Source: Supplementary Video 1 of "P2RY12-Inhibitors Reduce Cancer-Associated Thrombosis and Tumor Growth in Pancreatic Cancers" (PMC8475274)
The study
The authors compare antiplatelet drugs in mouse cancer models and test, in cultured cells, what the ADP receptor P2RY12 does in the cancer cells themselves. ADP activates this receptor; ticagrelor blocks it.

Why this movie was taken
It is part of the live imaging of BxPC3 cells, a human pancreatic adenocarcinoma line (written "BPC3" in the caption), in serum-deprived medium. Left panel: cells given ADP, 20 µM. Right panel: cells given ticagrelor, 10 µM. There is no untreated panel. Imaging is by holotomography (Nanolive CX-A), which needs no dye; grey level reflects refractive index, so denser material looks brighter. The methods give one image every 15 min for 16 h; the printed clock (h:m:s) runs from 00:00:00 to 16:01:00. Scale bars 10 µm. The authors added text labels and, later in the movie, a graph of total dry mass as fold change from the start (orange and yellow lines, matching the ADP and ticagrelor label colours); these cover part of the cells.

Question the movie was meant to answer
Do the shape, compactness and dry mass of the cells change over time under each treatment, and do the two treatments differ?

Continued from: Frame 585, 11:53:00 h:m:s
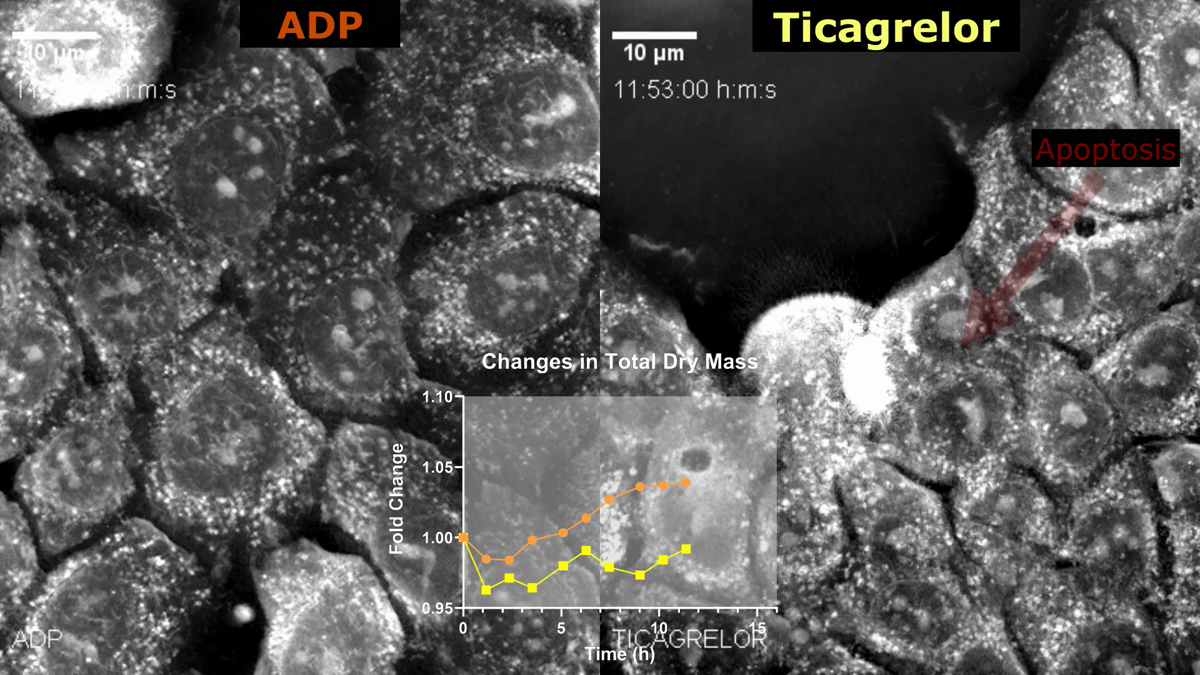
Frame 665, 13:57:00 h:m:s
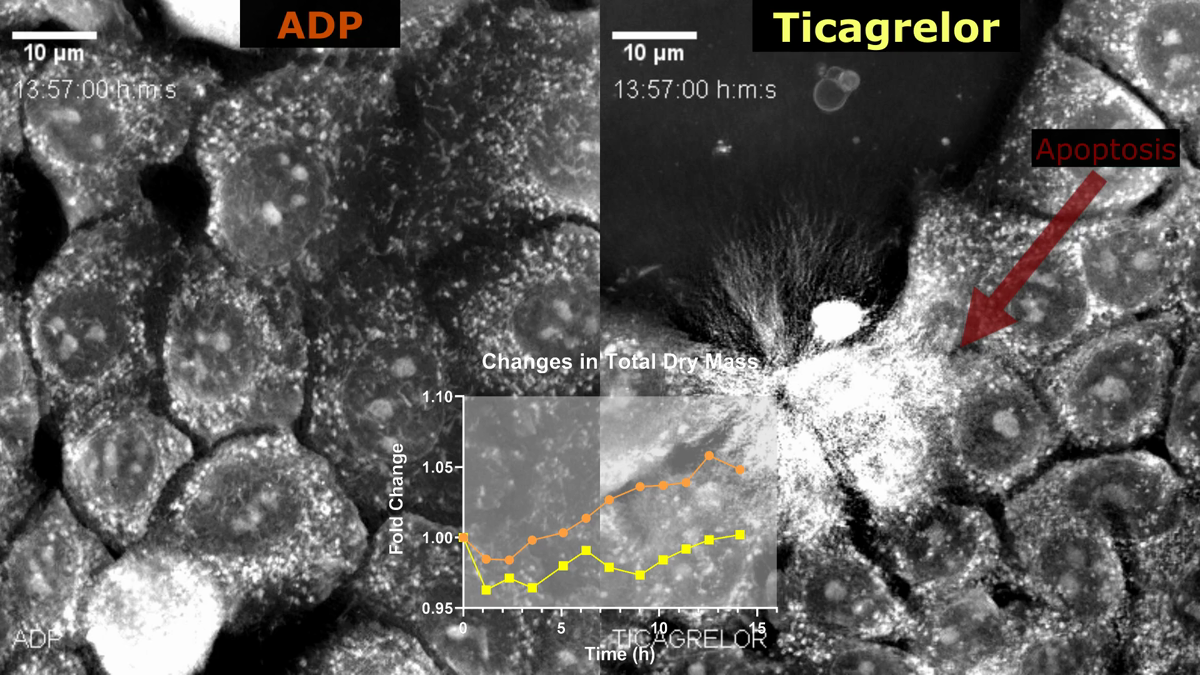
Beside the ticagrelor bare area, cell death is now the most likely reading. By 12:08 the border dome and very dense body have collapsed into one saturated mass with a rounded bulge. By 12:24 smaller dense bodies sit beside it, as when caspase-activated contraction drives blebbing and fragmentation. Saturation hides the chromatin, and I cannot say whether the border cell, whose paired nuclei do not reappear, the dense body or both died. One compact fragment, about 4-5 µm across, remains at the margin, and hollow vesicles appear in the bare area by 12:08, probably shed membrane. A fan of fine threads then grows: retraction fibres or fresh protrusions, possibly exaggerated by scattering. Dense material spreads over a neighbour, perhaps debris or that cell contracting, while cells behind keep nuclei and nucleoli.

Under ADP, central cells tighten and clefts widen around intact nuclei, and the threads across nuclei come and go without mitosis following. At the outer margin a granular cell, broad at 13:41, is a very dense ball by 13:57, probably entering mitosis.

ADP mass peaks near 1.06, then falls to 1.05; ticagrelor returns to 1.00. Local death has not become net mass loss.

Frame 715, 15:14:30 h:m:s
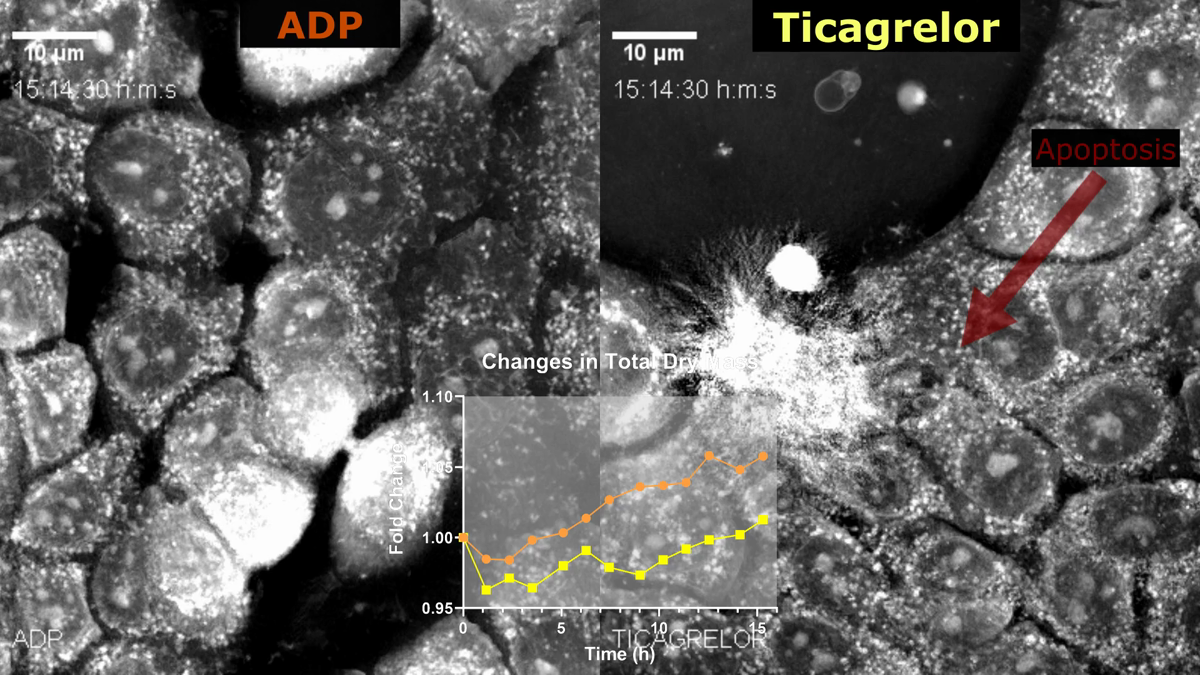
Two neighbouring ADP-treated cells divide in quick succession. The dense ball is still whole, about 15 µm across, at 14:12; by 14:28 it is two bodies, one flattening by 14:43 and the other more slowly. The broad cell beside it still shows a nucleus at 13:57, thickens by 14:12, is a saturated ball by 14:28 and becomes two bodies by 14:59. At 15:14 these remain joined by a thin strand, fitting a midbody bridge, while both begin to dim and spread. Saturation hides the chromosomes.

Under ticagrelor, the dense material recedes from neighbours from 14:12, leaving intact nuclei and nucleoli near the arrow, so it was probably debris or a temporary overlap and death stayed local. The compact fragment and threaded remnant persist while adjacent cells form a smooth margin.

Near 15.3 h, ADP mass recovers to about 1.06 and ticagrelor reaches 1.01. Since 9 h ticagrelor has gained at least as much, arguing against sustained growth arrest. Division redistributes mass without adding any.

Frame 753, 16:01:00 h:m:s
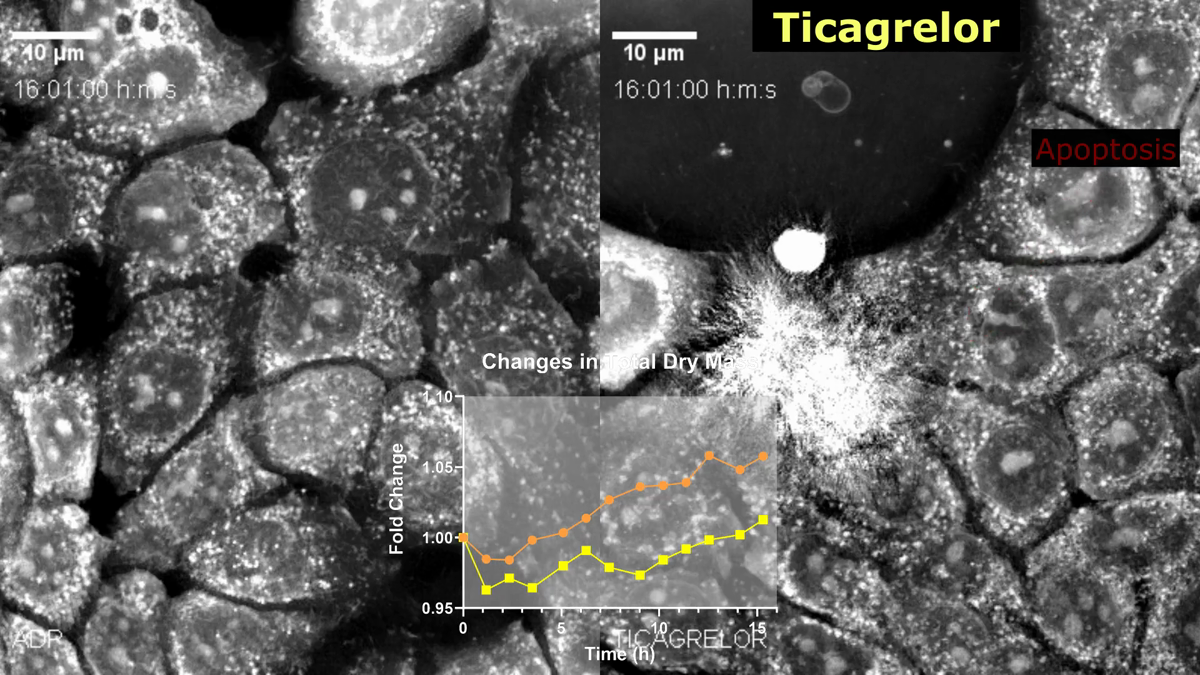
The recently divided ADP cells are re-entering interphase, as cortical tension falls and adhesions re-form. Their dense bodies dim and flatten within about 30 min, the thin strand is gone by 15:45, and thin cytoplasm partly fills the gap between them. The lower daughter spreads into a broad, granular cell with a faint nuclear outline by 16:01, while the upper one is still domed, its nucleoli not yet clear. The loss of brightness is thinning, not loss of mass.

Under ticagrelor, the compact fragment and its threaded remnant persist without being cleared, and neighbours keep intact nuclei and a smooth margin, so death has not visibly spread. One flanking cell rounds up around an intact nucleus.

The graph adds no point and ends near 1.06 with ADP and 1.01 with ticagrelor. The gap did not build steadily: it was about 0.02 at 1.2 h, 0.01 at 2.3 h, 0.06 at 9 h and 0.045 at the end. Both populations contract, respread and finish above their starting mass, ticagrelor only just; with one field each and no untreated control, the movie cannot attribute the difference to P2RY12.

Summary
BxPC3 cells balance actomyosin contraction, which rounds and thickens them, against adhesion and actin protrusion, which spread them thin. Both populations alternate between these states over 16 h, often within 15 min, usually with nuclei and nucleoli intact. Because rounding concentrates existing material, brightness alone does not report growth.

Division continues under both treatments. Under ADP, a probable metaphase plate appears at 2:19 and a cleft by 2:50, with two further likely divisions at 4:23–4:39, less certain ones near 6:12 and 7:14, and others at 9:18 and, twice, 14:28–15:14. Under ticagrelor two are likely, by 1:02 and at 3:37–4:23. A bare area at the field's edge widens into view from about 3:06 to some 1,000 µm² by 8 h and stays open, bordered by a probably tense, arc-shaped cell margin. A very dense body beside it (from 5:25) never visibly cleaves, and by 12:08–12:24 local collapse and fragmentation suggest cell death, where the authors mark apoptosis. Most neighbours stay intact to 16:01.

Dry mass dips in both fields in the first 1.2 h, then recovers, ending near 1.06 with ADP and 1.01 with ticagrelor.

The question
Partly. Shape and compactness change under both treatments, but mostly reversibly: dense and flat cells coexist in both fields at 4:39, 7:29 and 10:04. The fields already differed at 0:00, when ADP cells were broader and ticagrelor cells more compact. ADP cells also become more sharply outlined, so compaction does not cleanly separate treatments. The graph shows more mass with ADP throughout, by about 0.01 at 2.3 h, 0.06 at 9 h and 0.045 at the end, and ticagrelor cells ended near their starting mass. More divisions are seen under ADP, about eight against two, but several are uncertain and the numbers are small. The probable death is one local event. With one field each, cell traffic and no untreated panel, drug effects and P2RY12 dependence remain unproven.

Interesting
The very dense body lasts more than six hours without cleavage before the collapse. It stays about 9–11 µm across, while cells rounding for division measure about 12–17 µm, so a shrunken dying cell fits better than mitotic arrest. A cell engulfed by the border cell is another guess: in other cancer lines, dividing cells can be taken up and killed by neighbours, which may become multinucleate (PMC5505699), and the border cell may hold two nuclei. I am moderately sure that the body did not divide normally, but not which cell died. Histone-labelled chromatin, a membrane marker and a caspase-3 reporter would decide.

The bare area under ticagrelor stays open, although border cells repeatedly protrude. Epithelia often close such gaps with crawling or a contractile cable; here contraction may outpull adhesion. I am sure that it stays open, unsure why. Myosin and paxillin imaging, laser cutting of the arc, and matched gaps in untreated and ADP-treated sheets would test this.

Low-index vacuoles appear and vanish in ticagrelor cells (4:39, 7:29, 10:04), but ADP cells also show some, at the margin near 4:23–5:10 and at 16:01. They may be macropinosomes, although KRAS wild-type BxPC-3 cells take up much less albumin this way than KRAS-mutant cells (PMC5295440), or drug-induced swelling of endosomes. My confidence is low; fluorescent dextran uptake with EIPA and endosome markers would distinguish these.

